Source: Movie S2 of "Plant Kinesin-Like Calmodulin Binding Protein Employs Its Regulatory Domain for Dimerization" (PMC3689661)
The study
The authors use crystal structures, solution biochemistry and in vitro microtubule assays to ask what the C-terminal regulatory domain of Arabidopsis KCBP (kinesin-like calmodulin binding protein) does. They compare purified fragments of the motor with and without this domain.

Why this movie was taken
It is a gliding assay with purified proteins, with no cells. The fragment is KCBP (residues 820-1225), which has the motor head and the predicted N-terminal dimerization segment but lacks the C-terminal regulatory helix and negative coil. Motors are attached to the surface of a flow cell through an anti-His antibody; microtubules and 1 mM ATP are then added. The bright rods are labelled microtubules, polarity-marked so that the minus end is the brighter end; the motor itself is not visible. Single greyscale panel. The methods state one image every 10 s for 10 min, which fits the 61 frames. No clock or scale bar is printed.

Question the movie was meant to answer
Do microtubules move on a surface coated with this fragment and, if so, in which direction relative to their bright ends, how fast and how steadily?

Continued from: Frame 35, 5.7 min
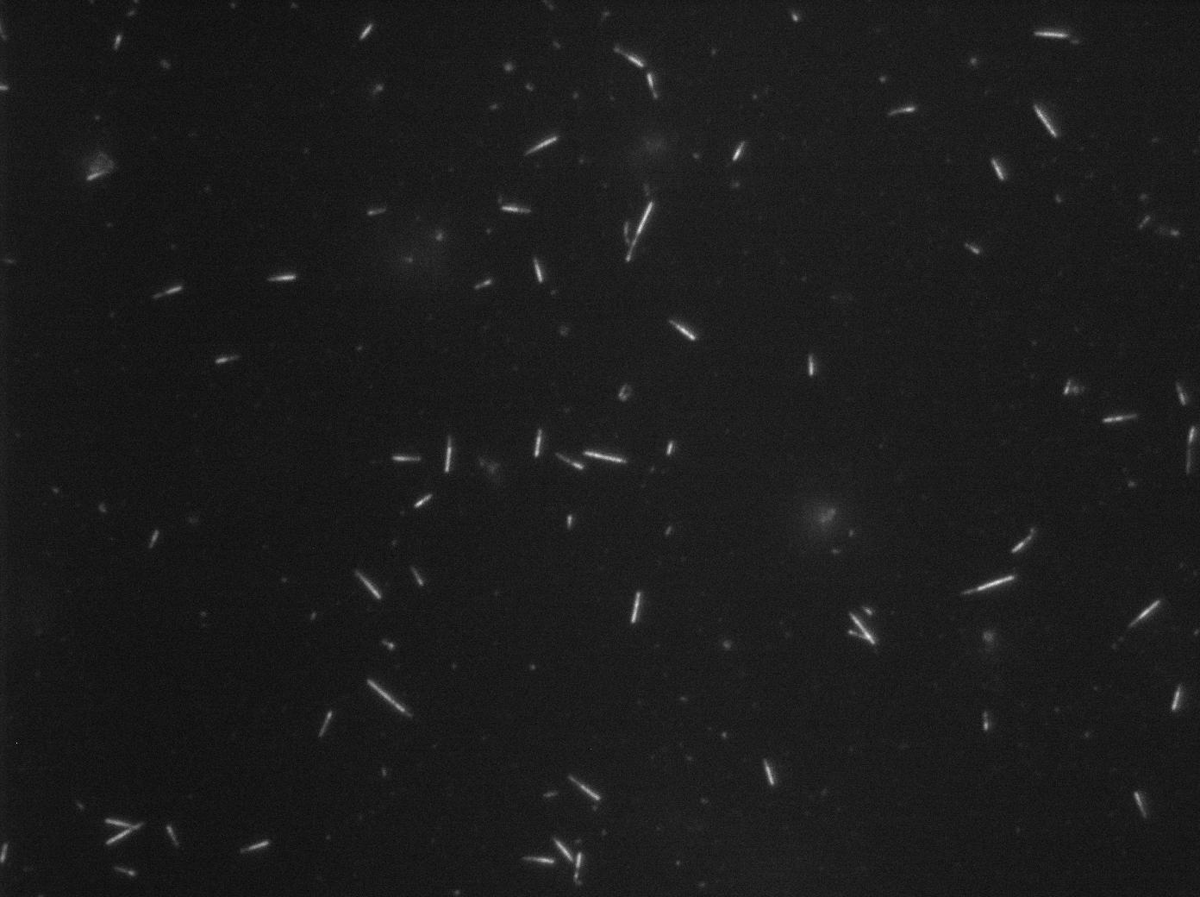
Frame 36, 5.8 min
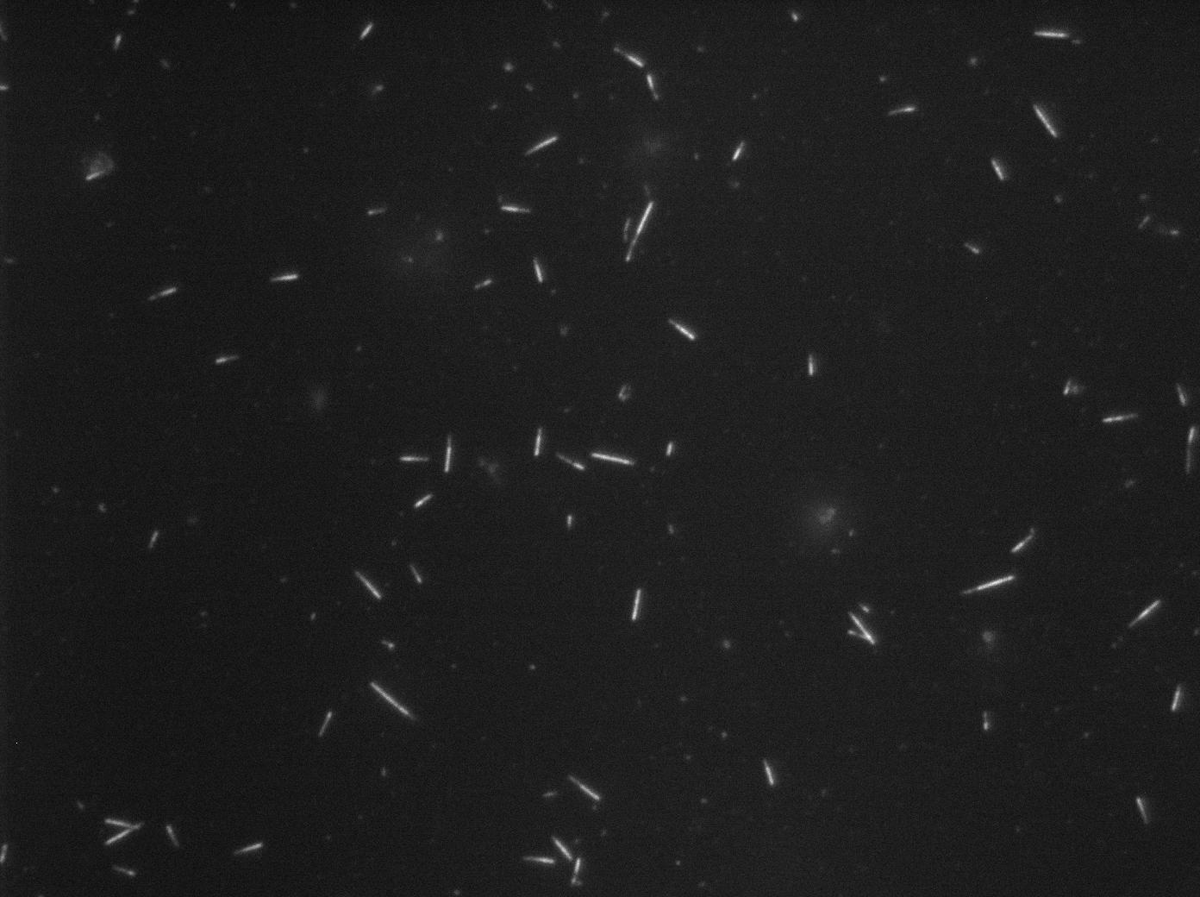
The KCBP motors go on driving plus-end-leading gliding, and within this 10 s step the speeds again differ between filaments. Several short polarity-marked rods advance about a fifth to a quarter of their length, some on nearly opposite headings, each with its bright minus end trailing. One is closing on an upright, nearly parked rod but has not touched it. The mover whose tip had just crossed the end of a parked rod does not advance in this step and still lies across it. By contrast, a long filament that had been sliding alongside another parked rod draws its trailing end clear, leaving that rod undisturbed, so contact does not always leave an attachment.

A much longer filament advances less than a tenth of its length, a smaller distance than the short movers, which fits extra drag or poorly coordinated motors beneath it. One rod shifts slightly toward what may be its brighter end, too little to count as reversed polarity. Most neighbours stay parked. A hazy filament appears near the surface but has not landed.

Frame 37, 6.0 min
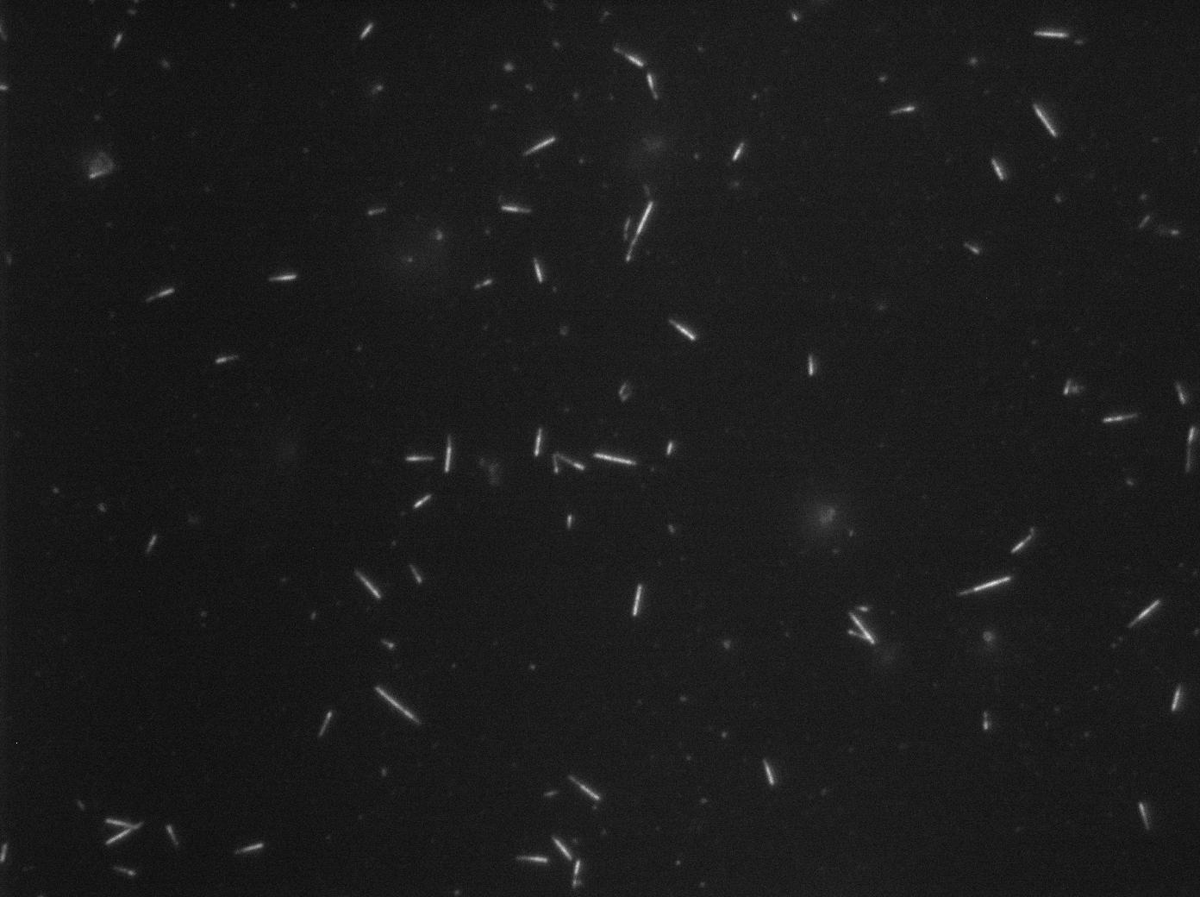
The KCBP fragments continue plus-end-leading, and so minus-end-directed, transport, with no reversal over this 10 s step. Short polarity-marked rods on different headings advance about a fifth of their length with bright minus ends trailing. The rod heading for an upright neighbour narrows the gap by a similar distance but has still not made contact.

One long filament also moves about as far as these short rods, roughly an eighth of its own length, while another long one lags and a third only creeps. Length alone therefore does not set speed here; local differences in active motors or drag remain the likelier cause.

Capture continues: a short microtubule appears sharply beside the dim plus end of a parked rod, making a V. Because it appears at full length in one interval, it probably landed from solution rather than grew, and the resident rod stays put. The hazy filament seen earlier has not landed where it hovered. Most other neighbours remain parked.

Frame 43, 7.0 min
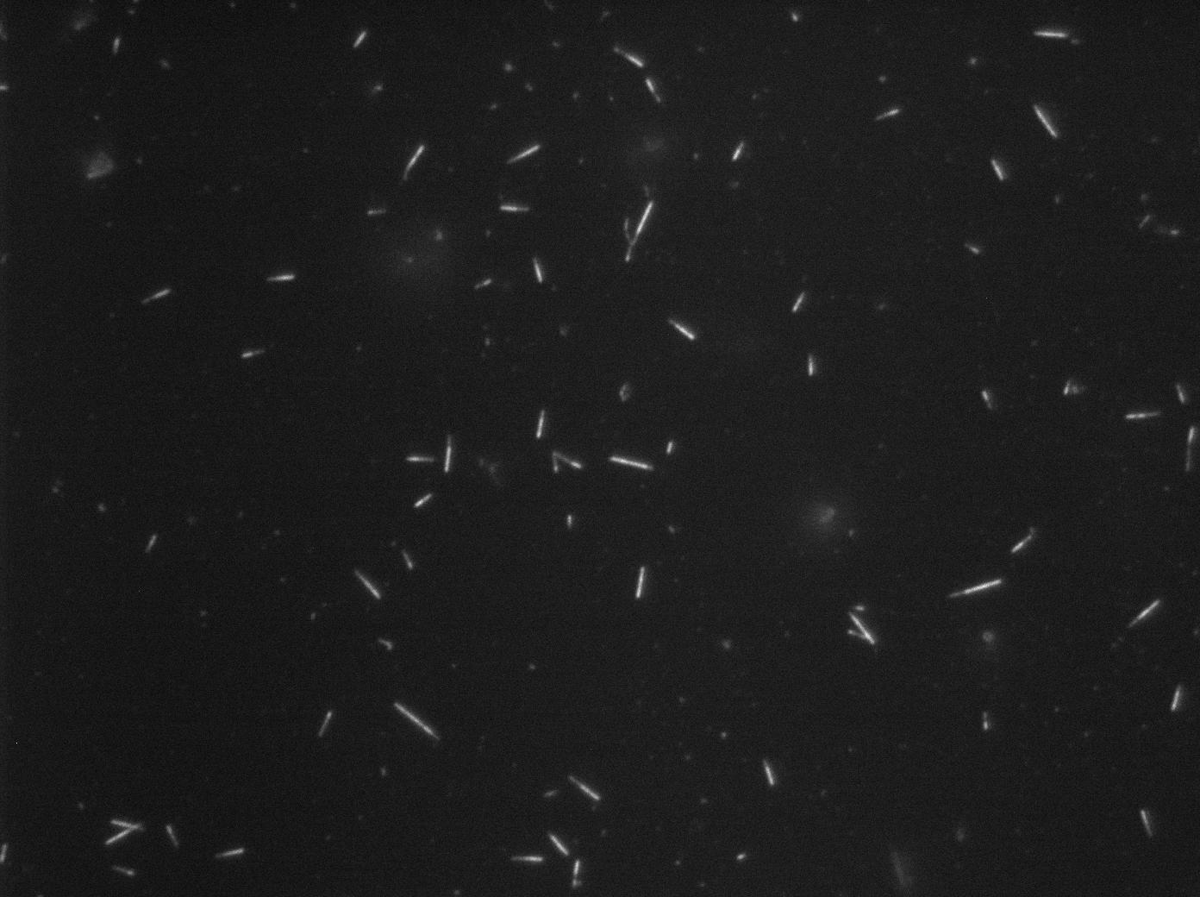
The surface-bound KCBP fragments sustain minus-end-directed stepping through this minute, and the readable movers still glide dim plus end first on several headings. The longest mover advances over 40% of its length in fairly even steps, about the same distance as a short marked rod that covers its full length. Several others go roughly two-thirds as far. A similarly long filament only creeps, then stops. Since similar speeds recur at different lengths, unloaded movers are probably limited by the motors' stepping cycle, while laggards feel local drag.

The rod that had been closing on an upright neighbour in the middle of the field now stands still for the whole minute with a gap still visible, so a mover can stall without touching an obstacle. Near the field's edge, another mover roughly halves its distance to a different upright rod. The newly formed V stays essentially fixed, so that landing started no detectable gliding.

Capture is clearly still active: at least three more filaments land, two coming from haze into sharp focus. The first tilts slightly on settling, then parks; another stays put for its first 20 seconds. The third landed too recently to judge.

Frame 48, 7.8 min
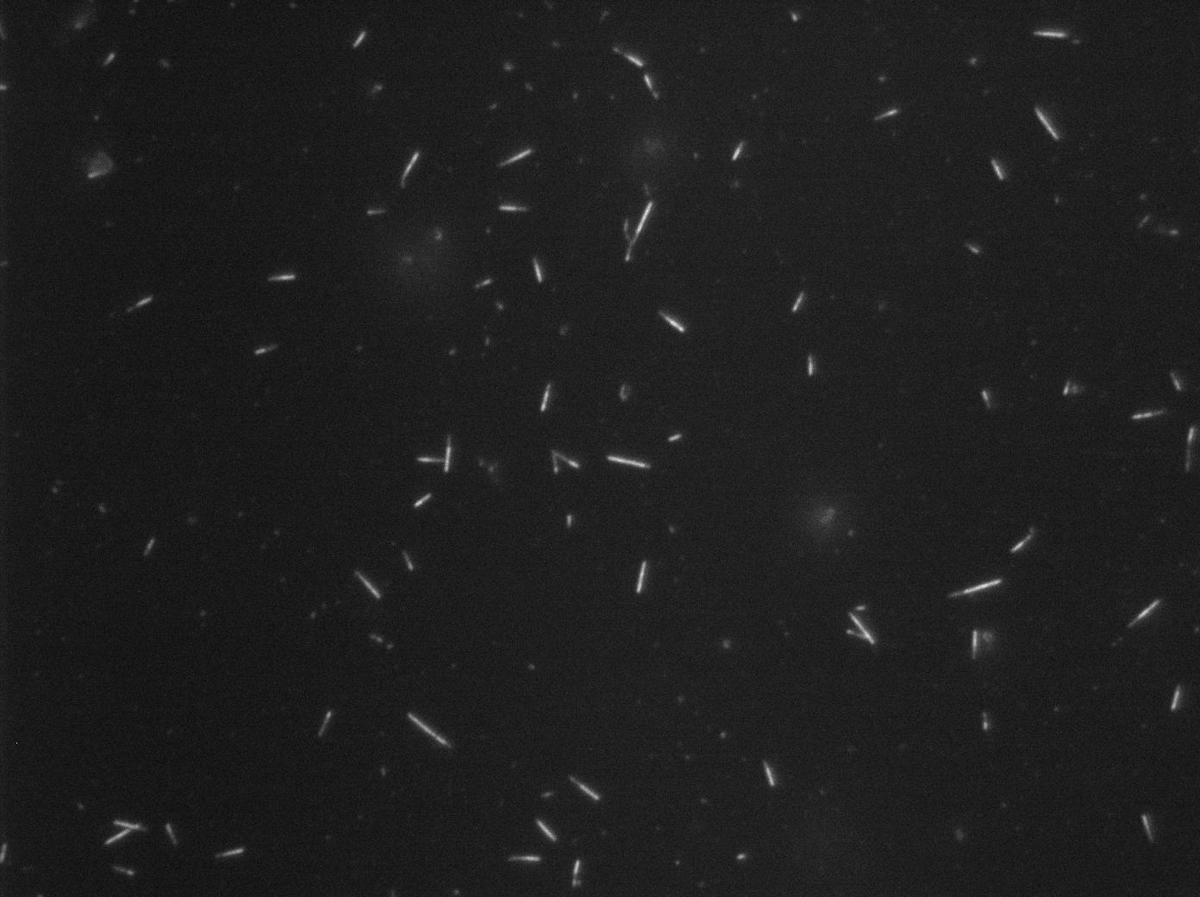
The KCBP fragments keep driving filaments along their own axes, and the readable movers still trail their bright minus ends, but collision and steering now differ from earlier. The short rod that had stood just short of its upright neighbour starts again, covers the remaining gap within about 20 seconds, and from about 7.3–7.5 min stays with its tip against it. An earlier mover got its tip over such an obstacle, so passage is not guaranteed; this tip may lie too close to the glass to ride over, or its motors may be too few. A chance stall at contact is equally possible, since this same rod had just stalled with nothing in front of it.

A very short rod swings from nearly upright to nearly flat while advancing about half its length or more. Few motors probably hold it at once, leaving it free to pivot, whereas a longer upright mover covers most of its length with only a modest turn.

One long filament creeps for about 30 seconds, then speeds up, consistent with release of a local drag. Another microtubule lands and stays put, while several hazy ones pass without capture. Most parked neighbours remain still.

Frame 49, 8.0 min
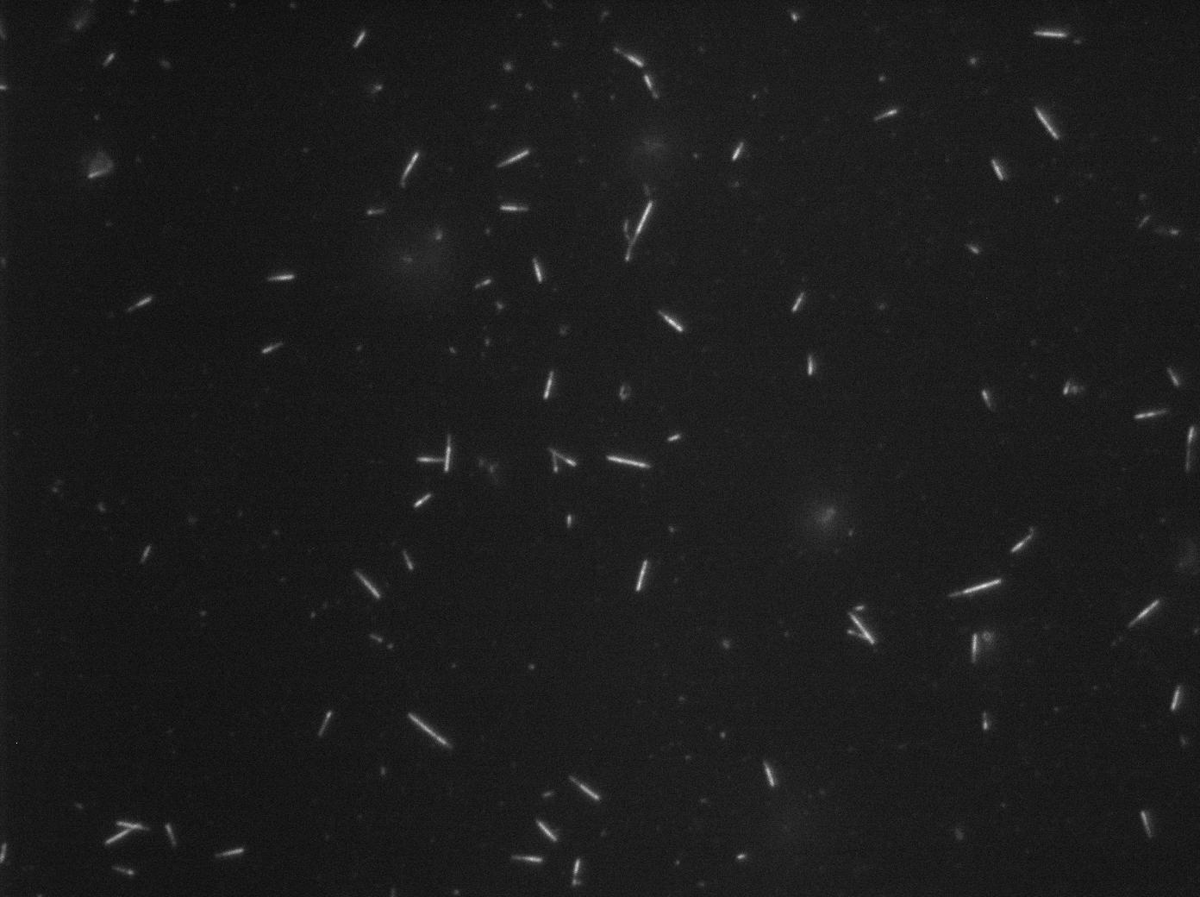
The KCBP fragments keep up plus-end-leading, minus-end-directed gliding, at different speeds under neighbouring filaments. A short upright rod advances about 40% of its length in this 10 s step and another covers nearly as large a fraction on an almost opposite heading. Both trail their brighter minus ends. A third moves about a quarter of its length while turning several degrees, probably because a motor caught its swinging tip slightly off line.

The rod that stopped against its upright neighbour has not moved on, and that neighbour remains undisturbed; the stop has now lasted about half a minute, no longer than the pauses seen in rods with a free path. By contrast, one member of a V-shaped pair slides a little farther past its stationary partner, so contact does not always arrest motion. Near the field's edge, another mover continues closing on an upright filament without reaching it.

Most other filaments, including the long diagonal one, stay parked. A hazy object appears near the edge but has not been captured.

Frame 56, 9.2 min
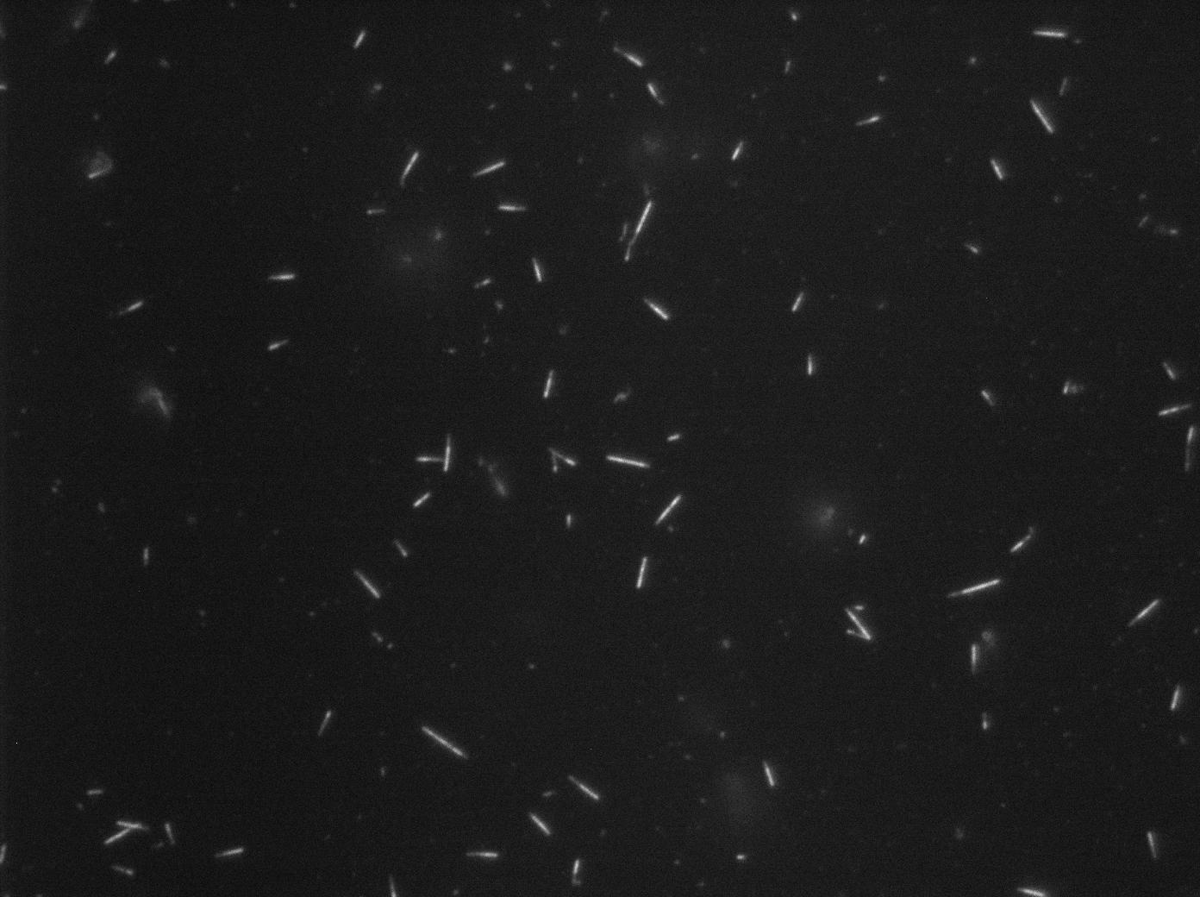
The KCBP fragments sustain plus-end-leading, minus-end-directed gliding late in the assay, so ATP and active motors are not yet limiting. One short marked rod travels about one and a half of its own lengths, while another, on a different line, covers most of a length; both trail their bright minus ends. A marked rod that had stood still for over six minutes, and restarted only shortly before, now runs about two-thirds of a length and stops again, so long-parked filaments can still be released. A long, nearly uniform filament barely moves at first, advances about a third of its length, then slows, probably as local drag changes beneath it.

The rod stopped against its upright neighbour is still there after another minute. The stop is lasting, but because uncontacted rods also stop for minutes, the neighbour need not be what holds it. The mover near the field's edge has instead reached a position just off its upright neighbour's end without visible contact. Another short rod pivots with little travel, consistent with few attachments.

Capture continues: a fairly long microtubule appears sharply and then stays put for about 30 seconds. Two hazy filaments linger without settling fully, probably loosely tethered, while another wanders through without capture. Most long-parked neighbours remain still.

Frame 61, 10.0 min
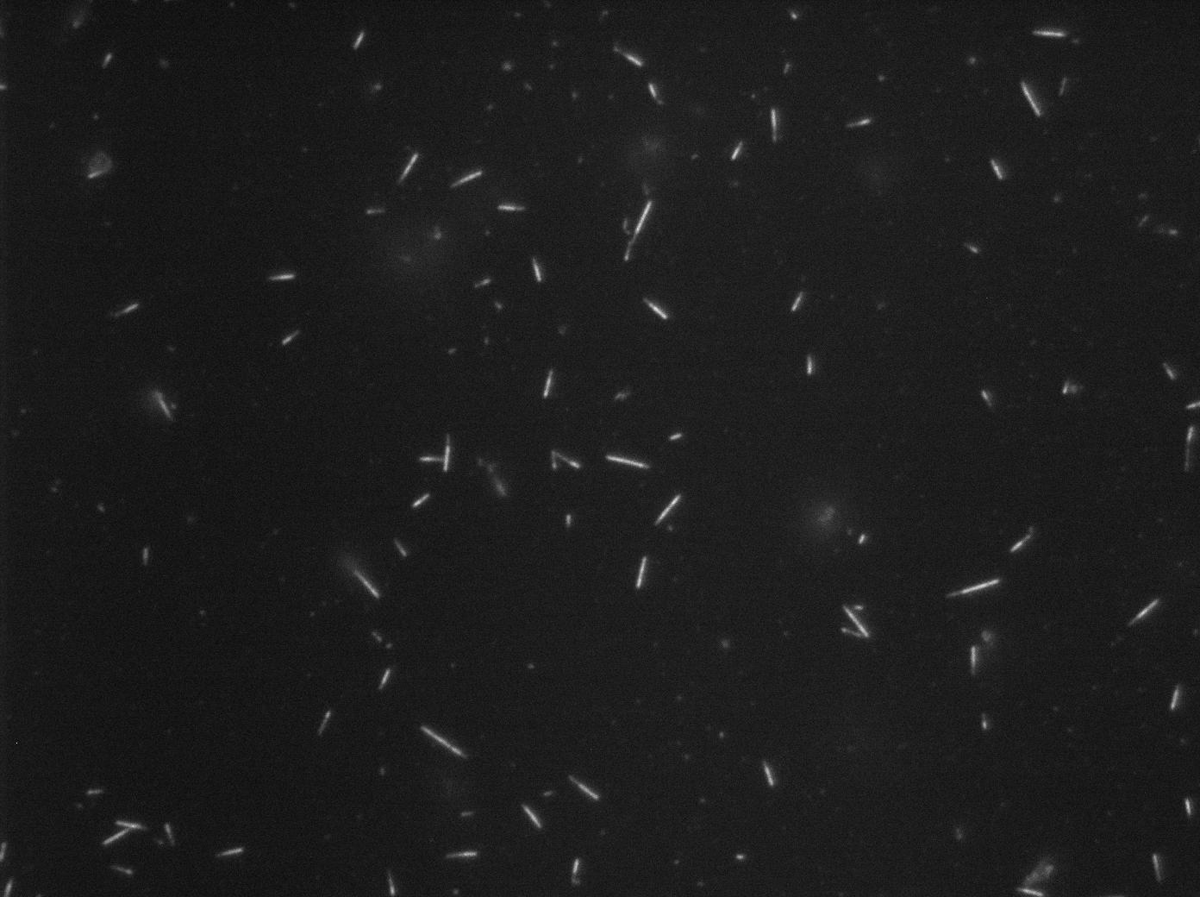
The KCBP fragments still drive minus-end-directed gliding at the end of the assay, so 1 mM ATP and motor activity have lasted the full 10 minutes. Two short marked rods advance about two-thirds of their length over 50 seconds, dim plus ends leading, while a third moves similarly but slower. A longer, less readable filament, nearly still for several minutes before, covers about half its length.

The mover at the field's edge passes beyond the end of its upright neighbour with a visible gap and leaves the field, so this was not a test of contact. The rod resting against another upright filament stays stopped, as does the earlier mover lying across the end of a parked rod; contact may hold them, but their motors or the glass could do so equally.

Capture continues: an upright microtubule appears sharply and then stays parked for about 30 seconds, and another short rod lands near the end. One lingering hazy filament is now clearer, as if settling; its counterpart remains blurred.

Across the movie, readable movers kept one polarity, supporting directed motility without the regulatory helix or negative coil. Gliding was stop-and-go: nearly every mover stood almost still for at least a minute at some point, each at its own time, and about two-fifths of filaments never moved appreciably.

